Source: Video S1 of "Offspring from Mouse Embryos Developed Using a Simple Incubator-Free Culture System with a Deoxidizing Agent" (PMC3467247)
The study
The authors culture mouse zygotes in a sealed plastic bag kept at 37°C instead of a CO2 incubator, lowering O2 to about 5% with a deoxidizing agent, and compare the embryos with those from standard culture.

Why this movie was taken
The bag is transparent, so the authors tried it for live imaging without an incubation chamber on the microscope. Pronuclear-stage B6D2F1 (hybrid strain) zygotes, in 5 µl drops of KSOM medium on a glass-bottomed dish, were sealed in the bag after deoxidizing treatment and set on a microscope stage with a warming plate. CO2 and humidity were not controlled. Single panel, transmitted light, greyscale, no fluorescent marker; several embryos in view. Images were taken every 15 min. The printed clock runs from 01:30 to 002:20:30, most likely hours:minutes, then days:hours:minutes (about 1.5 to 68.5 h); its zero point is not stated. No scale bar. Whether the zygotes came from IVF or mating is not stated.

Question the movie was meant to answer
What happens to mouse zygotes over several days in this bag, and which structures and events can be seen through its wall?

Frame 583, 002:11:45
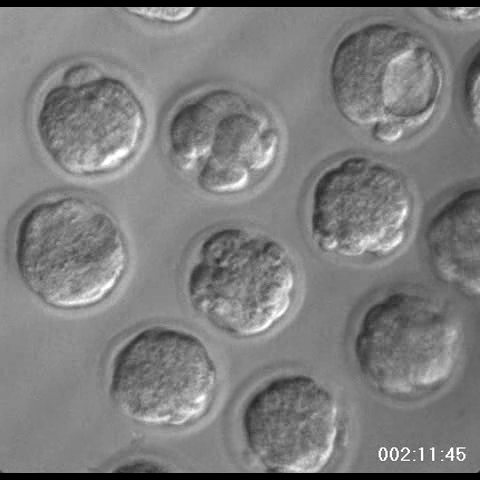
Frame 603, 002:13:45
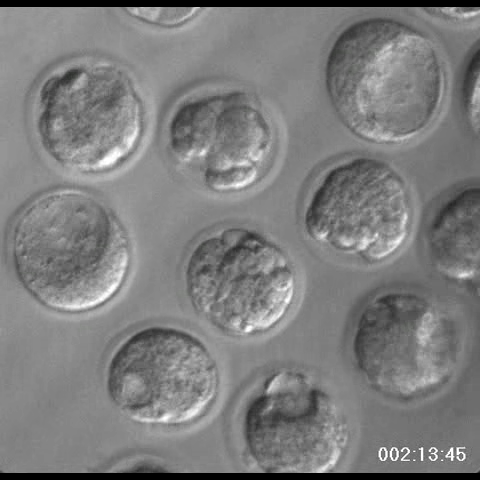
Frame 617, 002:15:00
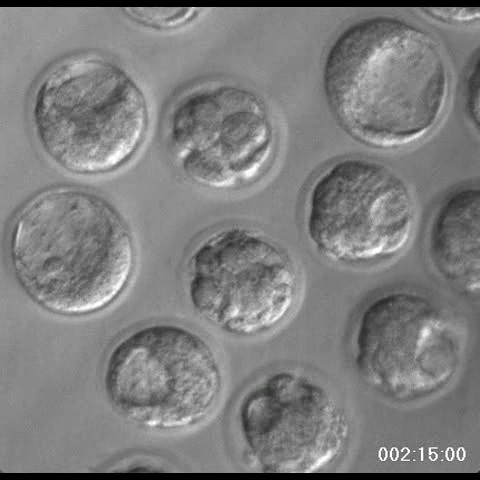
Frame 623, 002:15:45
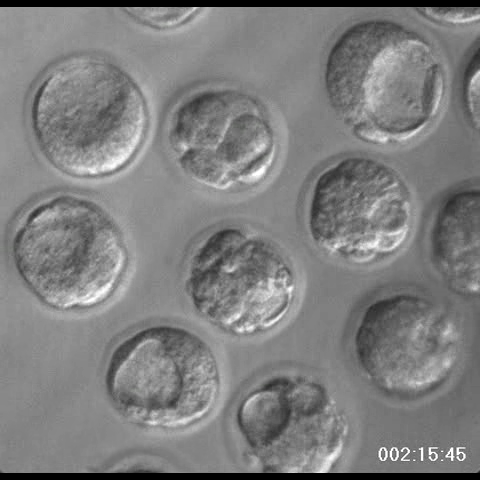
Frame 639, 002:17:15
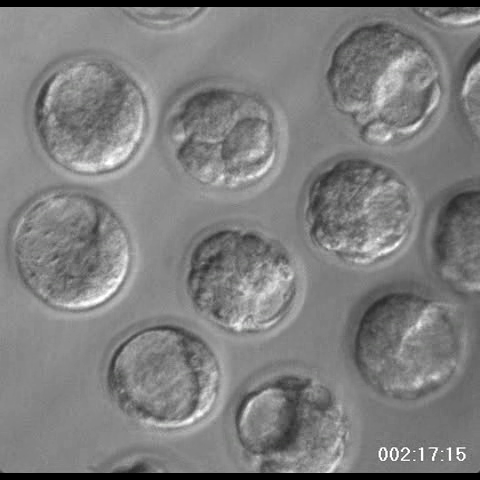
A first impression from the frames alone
Neighbouring blastocysts collapse fast and refill slowly, each on its own schedule. Seen: the upper-left cavity fills much of the embryo's upper half at 002:10:45 and is gone at 11:45. The notes time most collapses to within one 15-minute interval. Re-expansion took about half an hour (lower-left, after 15:45) to about three hours (upper-left, after 11:45). While one embryo shrinks, others in the field keep filling. Known: mouse blastocysts can collapse, and outer cells pump fluid behind tight junctions. Inference: a change in the shared surroundings (pH, osmolarity, temperature) should hit the embryos together, so the lack of synchrony favours an embryo-intrinsic trigger, such as a pressure threshold, one dividing wall cell or a cortical contraction. The varied refilling times may report how well each wall reseals. Whether the bag changes the frequency is unknown.

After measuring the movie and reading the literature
Blastocysts in one bag collapse at different times
In the last eleven hours of the movie four of the six mouse embryos with a clear fluid cavity shrank suddenly, seven times in all, and then refilled over roughly one to three hours, which is ordinary blastocyst behaviour; whether their timing is truly independent is not settled.

What cannot be tested comes first. The movie carries no marker for junctions, contraction or division, and the paper has no incubator movie. The cause of collapse, and any effect of the bag, are untested.

The event itself is real. Late in the movie embryos become blastocysts, hollow balls whose outer layer pumps fluid inwards. I traced eight rims in each distinct 15-minute image. Four of six embryos with a clear cavity collapse, seven times in all: upper-left 11:45 and 16:00, upper-right 15:15 and 17:00, left-middle 15:45 and 18:15, bottom-left 17:30. Steps are 10 to 25% of area against noise of about 2%. The zona stays still while the rim retreats and wrinkles; brightness, sharpness and drift are steady. A cruder second measure confirms three events, barely registers the first upper-left one, and is too noisy elsewhere. The lowest embryo's main cavity shows no clear collapse, and an unfocused one at lower right may have collapsed.

Collapse is fast in five of seven events; two spread over more than one interval. Refilling is slower: 3 h 15 min and 2 h in upper-left, about an hour and a half in left-middle, where half an hour was claimed. Upper-right never regained its peak.

The interpretation is partly supported. None of the seven main drops coincides, but chance alone would give no coincidence in about 62% of simulations. Against independence, left-middle starts shrinking when upper-right collapses, and bottom-left dips when upper-left collapses. Counting these, pairs within an hour exceed chance (P=0.04, uncorrected; 0.17 without the bottom-left dip). The test would catch a trigger hitting three of four embryos but not two. So a strong common trigger is excluded and a weak one is not. A single critical size is unlikely: collapse areas differ by about 40%, and upper-left outgrows its earlier collapse sizes; left-middle, however, collapses twice at nearly the same size, as a threshold of its own would predict.

The source paper passages read do not mention collapse, and its four figures and Table 2 show methods or end points. The phenomenon is known. The nearest opened study, with eggs of the same hybrid strain and the same medium, shows collapse within 5 minutes and re-expansion 24 minutes later in hatching mouse blastocysts, citing wall rupture. Single-embryo area traces with collapses exist, and collapse is routinely scored in human embryos. What remains new is a small, inconclusive comparison of timing among neighbours.

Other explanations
1. Shared trigger or raised hazard from medium, temperature or light: a trigger collapsing 3 or 4 embryos in one interval is excluded by the test; a weak or two-embryo influence is not, and the mild 1-h clustering with 6 of 7 events in 15:15-18:15 fits it. About 25%. The same spread is expected if embryos simply reach the stage together.
2. Focus, rotation or stage artefact: against, steady sharpness and drift, fixed zona, wrinkled rim. About 3%; could alter the size of the small LL and second UR drops.
3. One critical radius for all: against, sizes vary about 40% and UL outgrows its earlier collapse sizes; ML's two equal sizes go the other way for an own-threshold version. About 5% for the universal form.
4. Dividing outer cell opening the wall: not visible. Cannot tell.
5. Bag stress (CO2 and humidity uncontrolled): no control movie. Cannot tell.
6. Refill time as a measure of resealing: cannot be separated from pumping, cell number or a second leak.

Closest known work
Nearest opened: PMC5383253, mouse embryos from B6D2F1 eggs in KSOM, 5-min time-lapse. Same: collapse between images 5 min apart and re-expansion 24 min later; collapse inside the zona described as already investigated; rupture and leakage cited as cause. Differs: hatching stage, incubator, collapse defined as at least 50% area loss (none of the 7 events here reaches that), no synchrony test. Inside collapse occurred in 4 of 9 unhatched blastocysts there.
PMC12043133 (opened at passages): area and sodium traces of single mouse blastocysts, including collapses. Differs: dye-loaded, other aim.
PMC10546075 (opened at passages): human review, mechanism of spontaneous collapse unclear.
PMC4491087 (Togashi 2015, frequent collapses in mouse): could not be opened.
PMC6993169, PMC6993166: abstracts only, human.
Niimura 2003, contractions in mouse blastocysts: seen only as a citation.
Left as new: only the small timing comparison among four co-cultured embryos, which is inconclusive.

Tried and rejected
Texture segmentation merged neighbours; first long tracing run returned nothing; misplaced seeds gave wrong outlines. Second diameter measure confirms 3 events but is too noisy for the rest. Automatic drops not counted as collapses: C 589 (-12.6%) and 607, TC 591, LR 611 (-13.1%) and 663, R 667, UL 597, ML 659, UR 577, 581 and 593; these are lobed or unfocused embryos, or tracker jumps, so the tracker alone gives false positives in them. LR may truly have collapsed around 15:15-16:00. Half-hour refilling of ML rejected. Universal size rejected. Shared trigger hitting most embryos rejected; weaker one not. Searches returned no paper testing mitosis-linked collapse, which is not evidence of absence.

